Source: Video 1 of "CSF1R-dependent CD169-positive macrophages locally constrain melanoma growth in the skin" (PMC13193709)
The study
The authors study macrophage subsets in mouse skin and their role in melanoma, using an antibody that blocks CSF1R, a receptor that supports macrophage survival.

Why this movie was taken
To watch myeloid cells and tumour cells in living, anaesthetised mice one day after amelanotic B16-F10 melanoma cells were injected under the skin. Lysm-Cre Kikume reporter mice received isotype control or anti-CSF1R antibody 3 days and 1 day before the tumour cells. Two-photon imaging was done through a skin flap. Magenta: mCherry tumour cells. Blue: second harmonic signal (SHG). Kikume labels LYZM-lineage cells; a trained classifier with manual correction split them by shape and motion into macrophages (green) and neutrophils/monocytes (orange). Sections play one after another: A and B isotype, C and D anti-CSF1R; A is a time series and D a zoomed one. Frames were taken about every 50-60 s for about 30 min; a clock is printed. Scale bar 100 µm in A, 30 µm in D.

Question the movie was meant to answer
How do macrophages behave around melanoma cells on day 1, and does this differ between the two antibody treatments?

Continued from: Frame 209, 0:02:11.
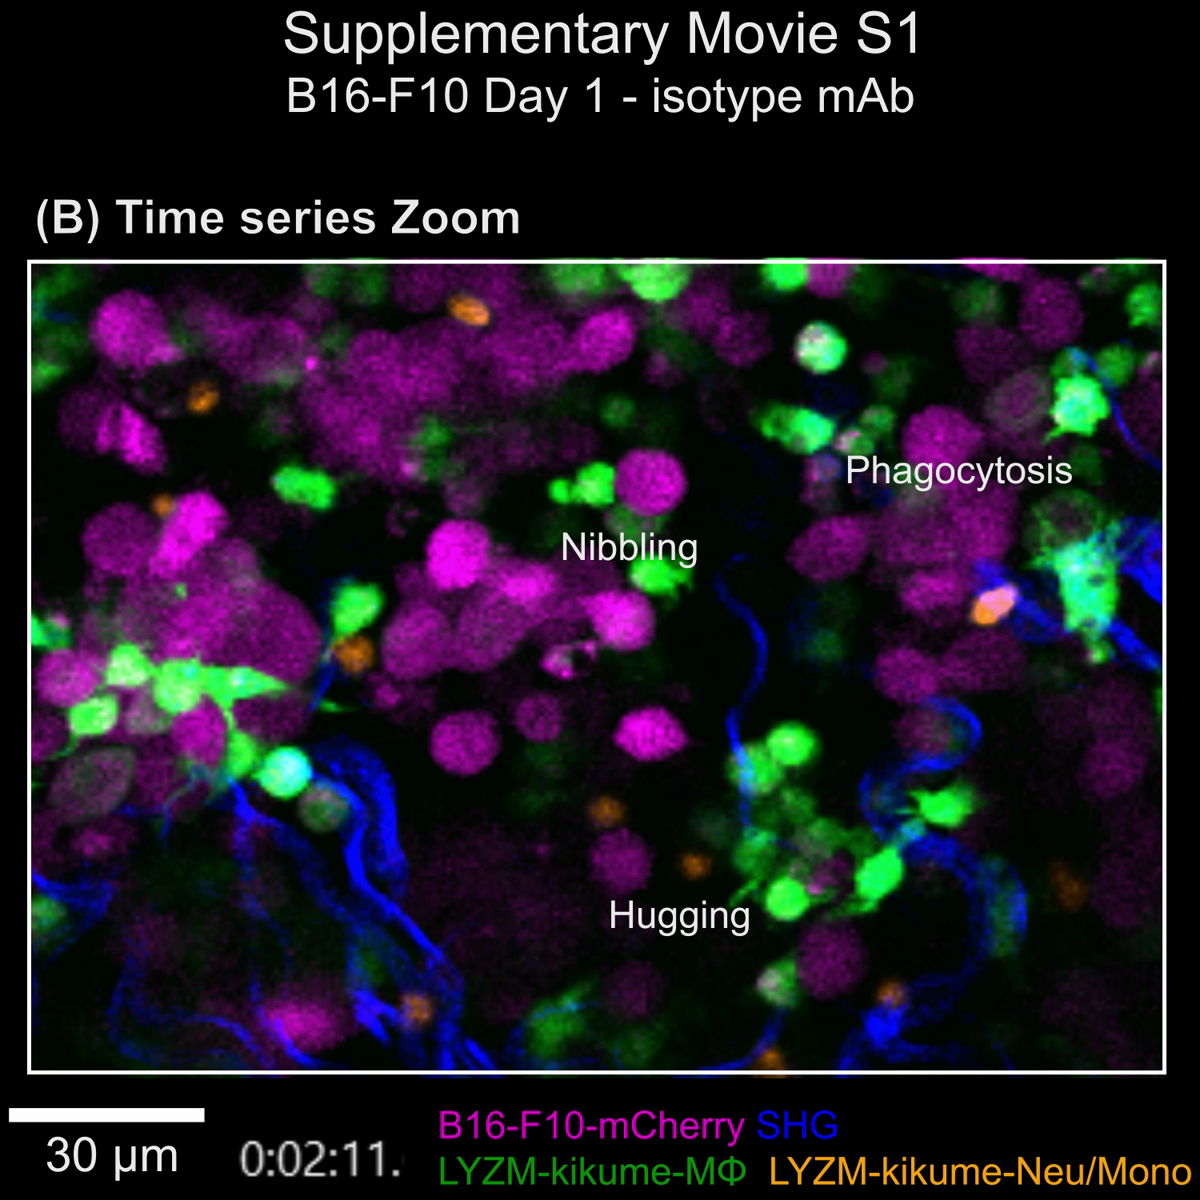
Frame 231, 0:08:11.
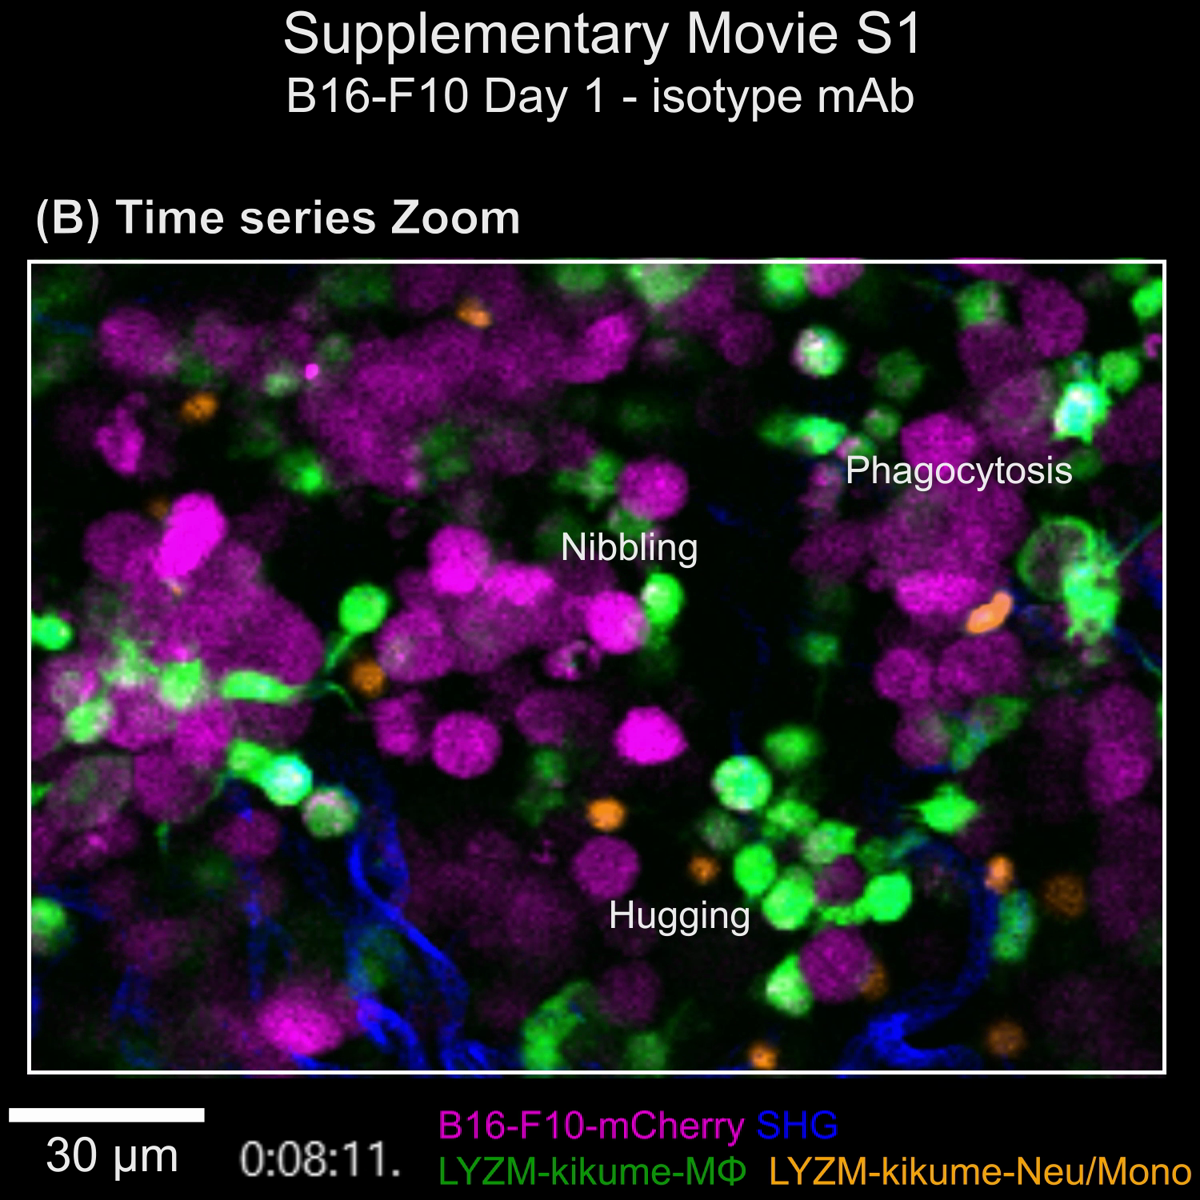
The macrophages keep their melanoma contacts while changing shape locally. The plane drifts in depth and back over these minutes, and collagen fades and returns with it. The "Hugging" macrophages surround the same dim tumour cell throughout, so the contact is sustained, yet it remains intact and unengulfed.

The lower "Nibbling" macrophage begins to slide around its tumour cell. It sends a short process down the tumour cell's side at 3–5 minutes, and its body follows from about 6 minutes, going from flattened to rounder without letting go. The pale spot of mixed signal at its edge, present since 0:00, moves with it, so this is probably cargo inside the macrophage; no bite was seen.

The "Phagocytosis" macrophage shows its rim again, joined to the lobed body, which supports one cell cut at different depths around an existing cargo.

Beside the central clump, the elongated macrophage narrows and extends a thin process, while its rounded neighbour shows a tail, probably cytoskeletal remodelling. The neutrophil/monocyte at the flank elongates without leaving; others near the collagen come and go with focus, so recruitment is not shown.

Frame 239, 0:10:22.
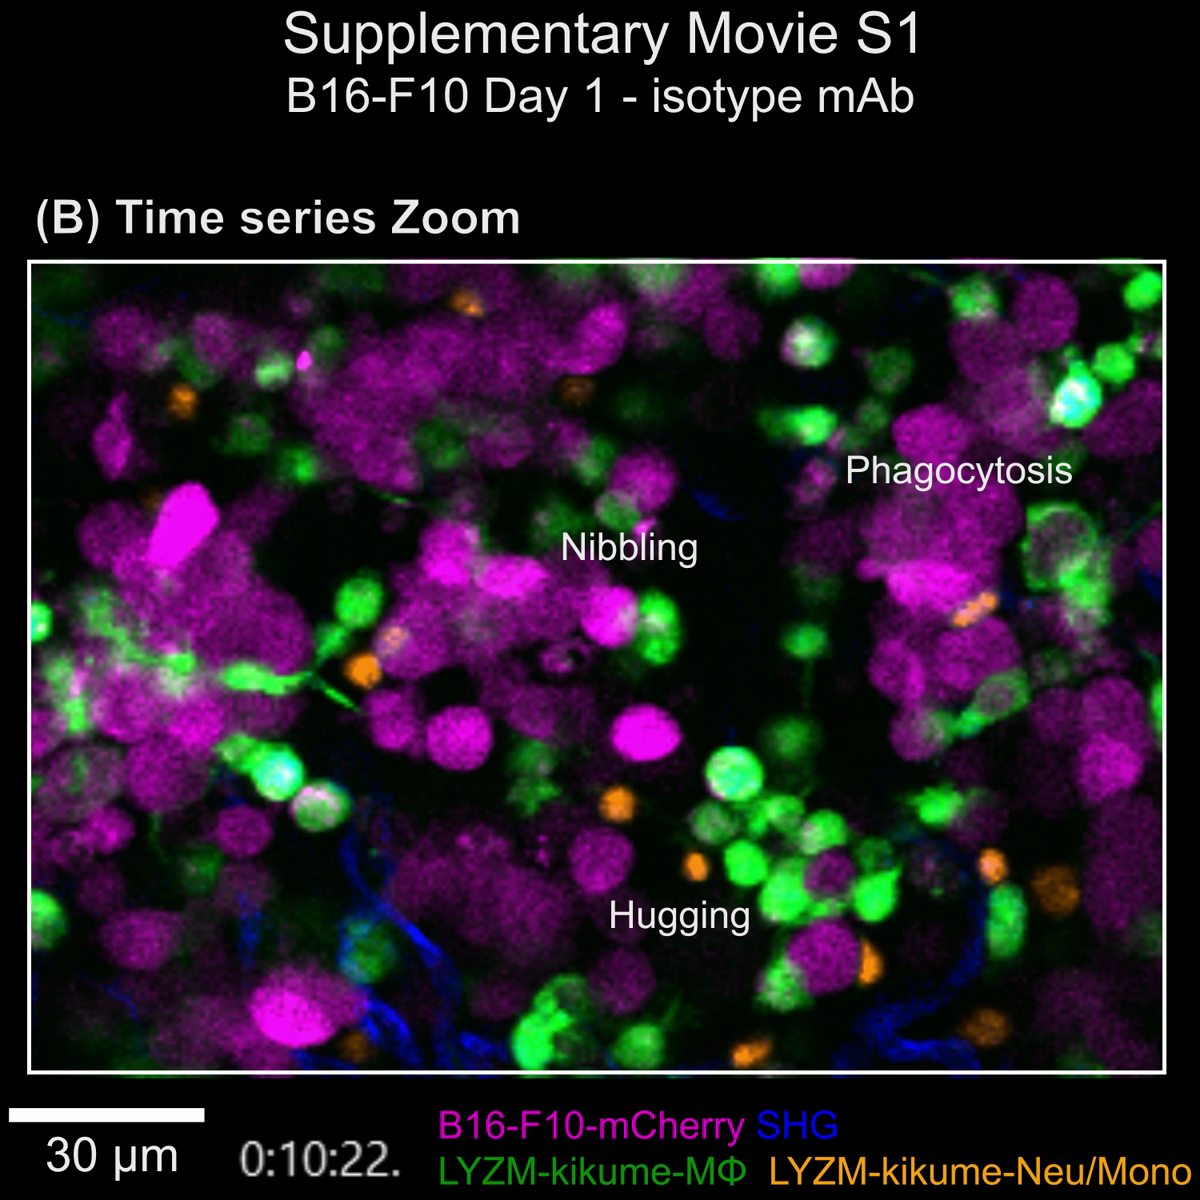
The "Nibbling" macrophage completes a slide from the top of its melanoma cell to its flank without letting go. Since about 6 minutes its body has moved roughly 10 µm by the wider view's scale, while the tumour cell has stayed in place, and the last two minutes cover much of that as the macrophage lengthens along the contact. Its pale spot travels with it, which supports cargo carried inside a crawling macrophage. No fragment is seen leaving the tumour cell, which keeps its size, so nibbling remains an inference.

Beside the central clump, the elongated macrophage's fine process reaches farther into the gap, crossing near its rounded neighbour's tail, probably through continued actin-driven probing.

The "Phagocytosis" macrophage keeps its rim around the same dim body, with no clear shrinkage of the cargo. A second macrophage under that tumour clump now shows a rim around a greyish interior that contains mCherry signal; its abrupt appearance, as other cells also change brightness, suggests refocusing rather than fresh uptake.

The "Hugging" cluster still holds its intact tumour cell. The flank neutrophil/monocyte narrows and looks beaded but stays beside its clump, so it is deforming or leaving focus rather than travelling.

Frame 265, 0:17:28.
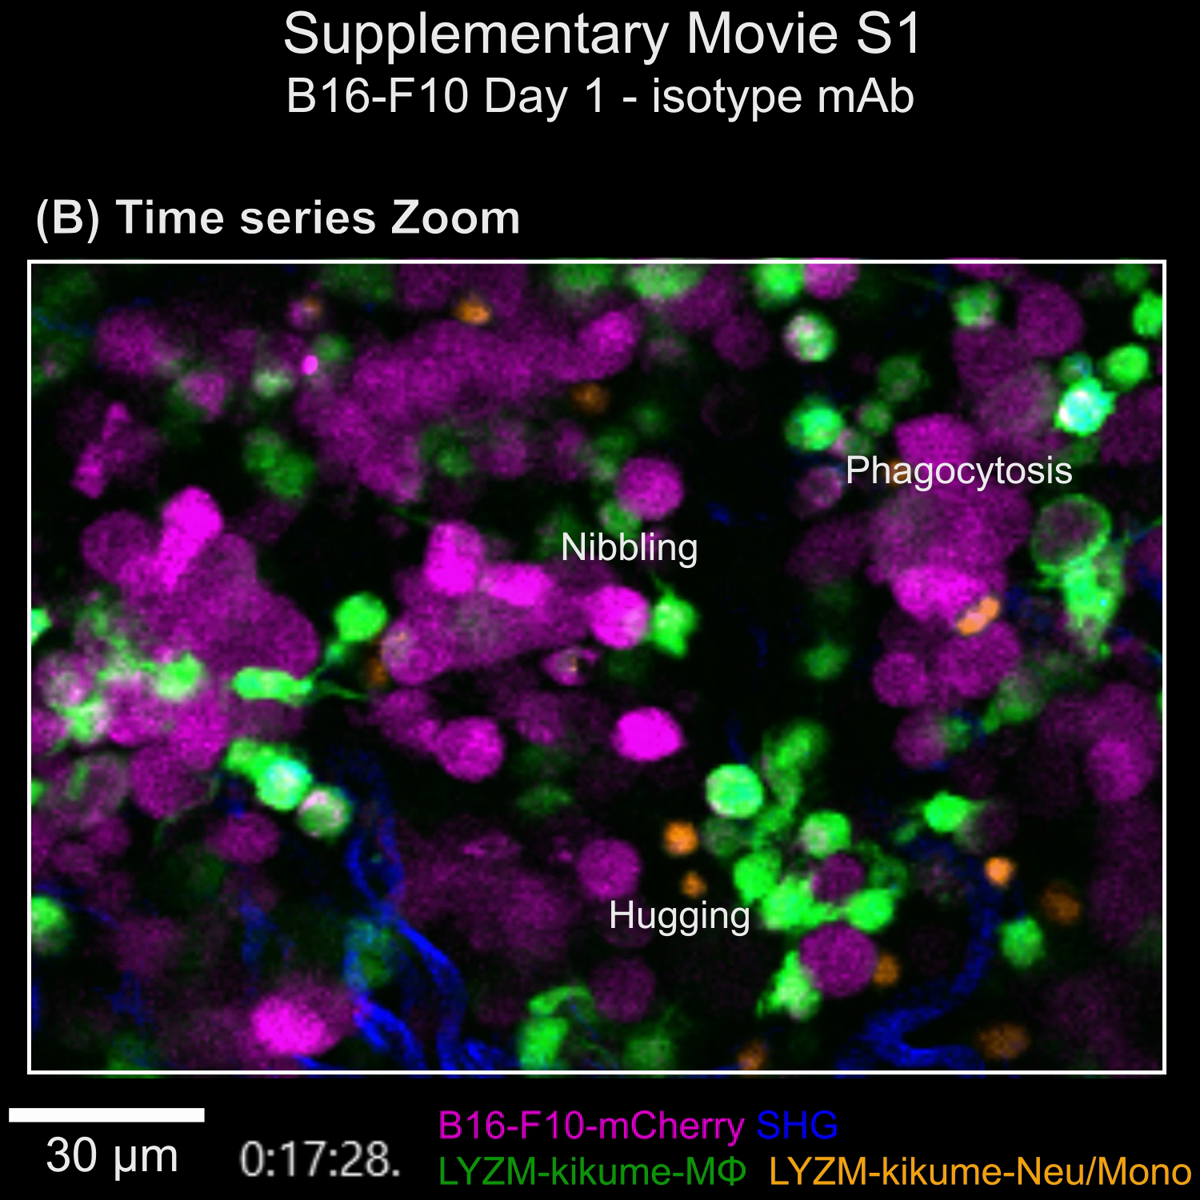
A neutrophil/monocyte approaches the "Hugging" cluster while the macrophages there reshape around their tumour cell. It moves steadily, roughly 10–15 µm over seven minutes depending on which scale bar is trusted, and ends beside the macrophages; neighbouring tumour cells barely shift, so this is crawling rather than tissue drift. Attraction by local signals is possible, but one track cannot show it.

Within the cluster, upper macrophages lengthen and link toward a neighbour, though changing depth exaggerates this. The macrophage on the adjoining tumour cell becomes pointed. The hugged cell remains intact.

The "Nibbling" macrophage stays on its tumour cell's flank, rounds up, then puts out several short spikes. Pale overlap at the contact swells at about 11–12 and 15–16 minutes, each time as collagen fades, and shrinks as collagen sharpens, so it mostly reports overlapping edges at changing depth. Its tumour cell does not shrink, and transfer is unproven.

The "Phagocytosis" macrophage keeps a rounder rim around its dim cargo while its lobed body spreads fine processes. The second macrophage below it keeps its mCherry-containing interior and stretches toward the gap between the tumour clumps.

The flank neutrophil/monocyte vanishes and returns in place as collagen blurs and sharpens, so it probably never leaves.

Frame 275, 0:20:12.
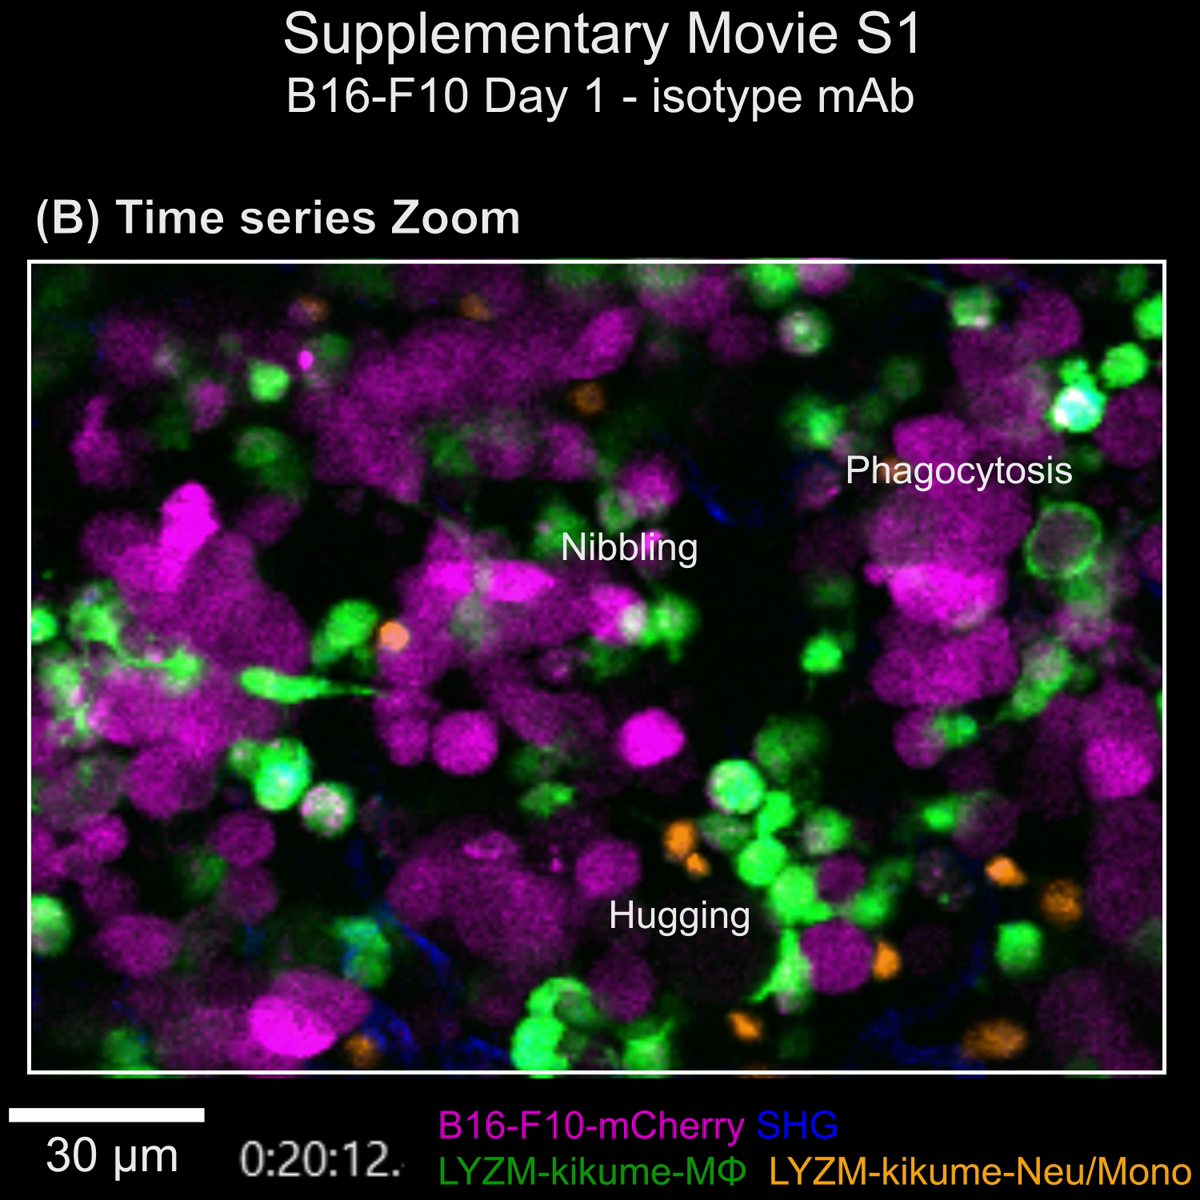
The second macrophage under the flank tumour clump now crawls, taking tumour-coloured cargo with it. In about three minutes its mCherry-containing body moves roughly 8 µm upward toward the "Phagocytosis" cell, ending at the macrophage's leading end with the Kikume-bright body trailing, while the tumour cells around it barely shift. Joint movement makes ingested material more likely than chance overlap, although this uptake also was not seen.

At "Nibbling", the pale zone of combined Kikume and mCherry signal swells again from about 18 minutes to a discrete bright spot at 20:12. It does so as collagen fades, as in the two earlier swellings, so a macrophage lobe overlapping the tumour cell in depth explains it better than a bite, and no fragment detaches.

In the "Hugging" cluster, the linked upper macrophages become compact and rounded while still bordering an intact tumour cell; the pointed one below lengthens and puts out a foot. Beside them, two neutrophils/monocytes close to near contact, mainly through a few micrometres of movement by the smaller one.

The "Phagocytosis" rim now encircles its dim cargo completely while the lobed body fades, which fits a different optical slice through the same cell. Near the central clump, the elongated macrophage keeps its process extended, and its rounded neighbour loses its tail.

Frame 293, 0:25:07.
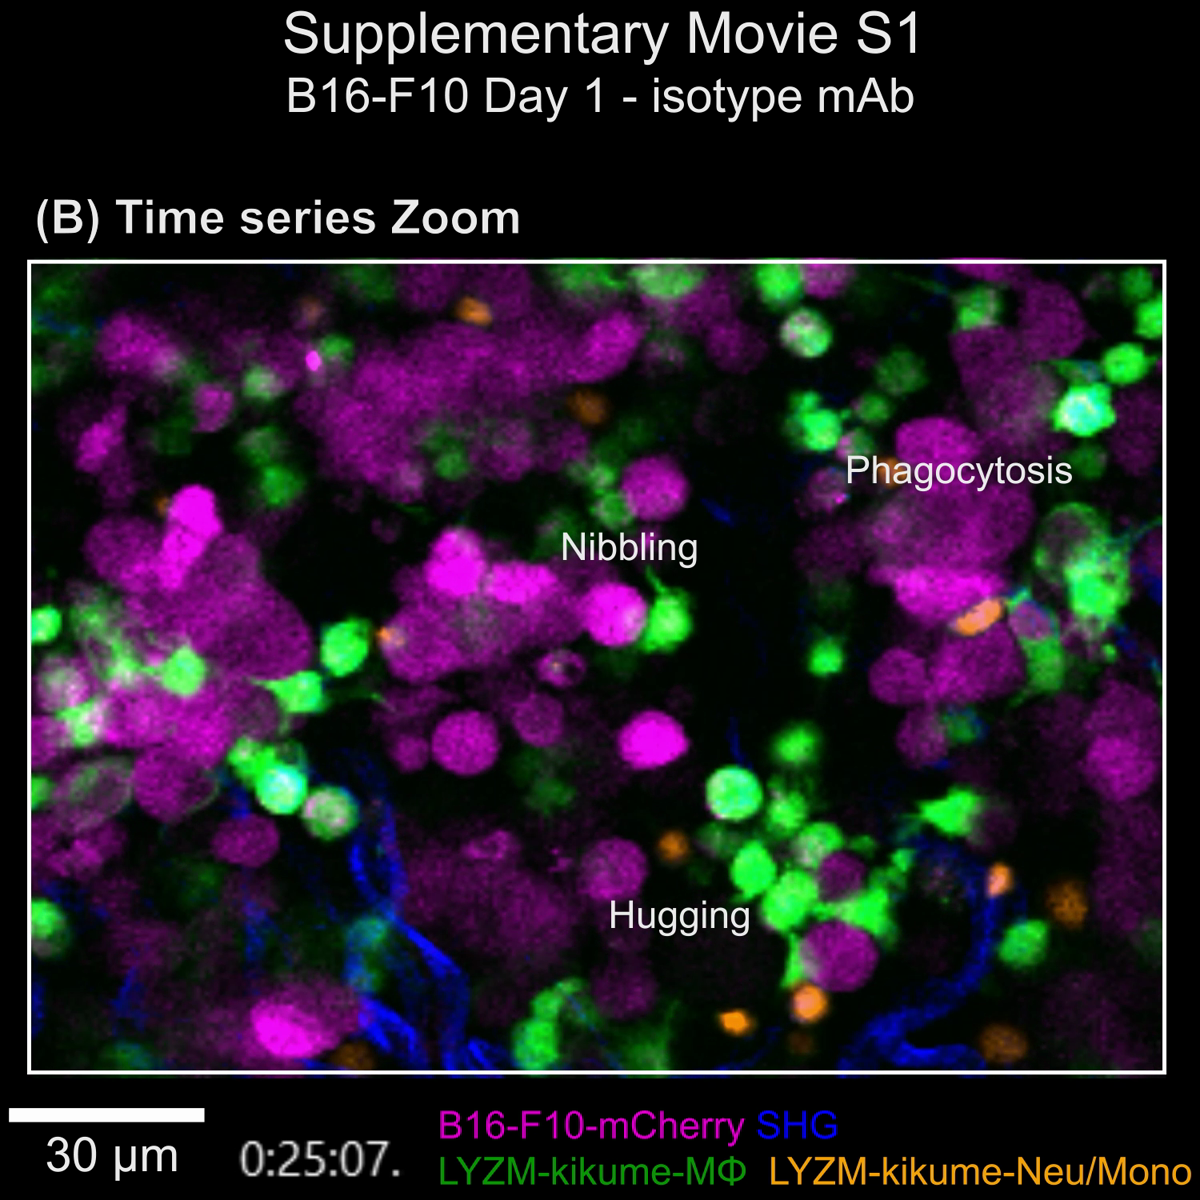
The cargo-bearing macrophage under the flank tumour clump pushes on into the gap beside the "Phagocytosis" cell. Its mCherry body, at the front, advances roughly another 9 µm by 24–25 minutes, and by 25:07 Kikume signal borders its far side as well, so the macrophage seems to hold it from both ends. This is the most convincing migration by a macrophage here.

At "Nibbling", the pale overlap clears by about 21 minutes, returns at 22–24 and is largely gone at 25:07, again following collagen focus. The macrophage still touches a smooth, undiminished melanoma cell, with a spike projecting away. The "Phagocytosis" cell likewise alternates between rim and lobed body with collagen focus, around an unchanged cargo.

Beside the central clump, the elongated macrophage keeps its long process until about 23:12. Its body then rounds up by 24:01, and only a faint strand is left of the process by 25:07, probably through actomyosin retraction.

The "Hugging" macrophages keep their tumour cells intact, while the lower one loses its foot. A neutrophil/monocyte disappears from the larger tumour cell's side by 24:18, and one appears beneath it at 25:07. It could have crawled around that cell, but it occupies the place of a pale body previously attached to the macrophage, so a changed classification is also possible.

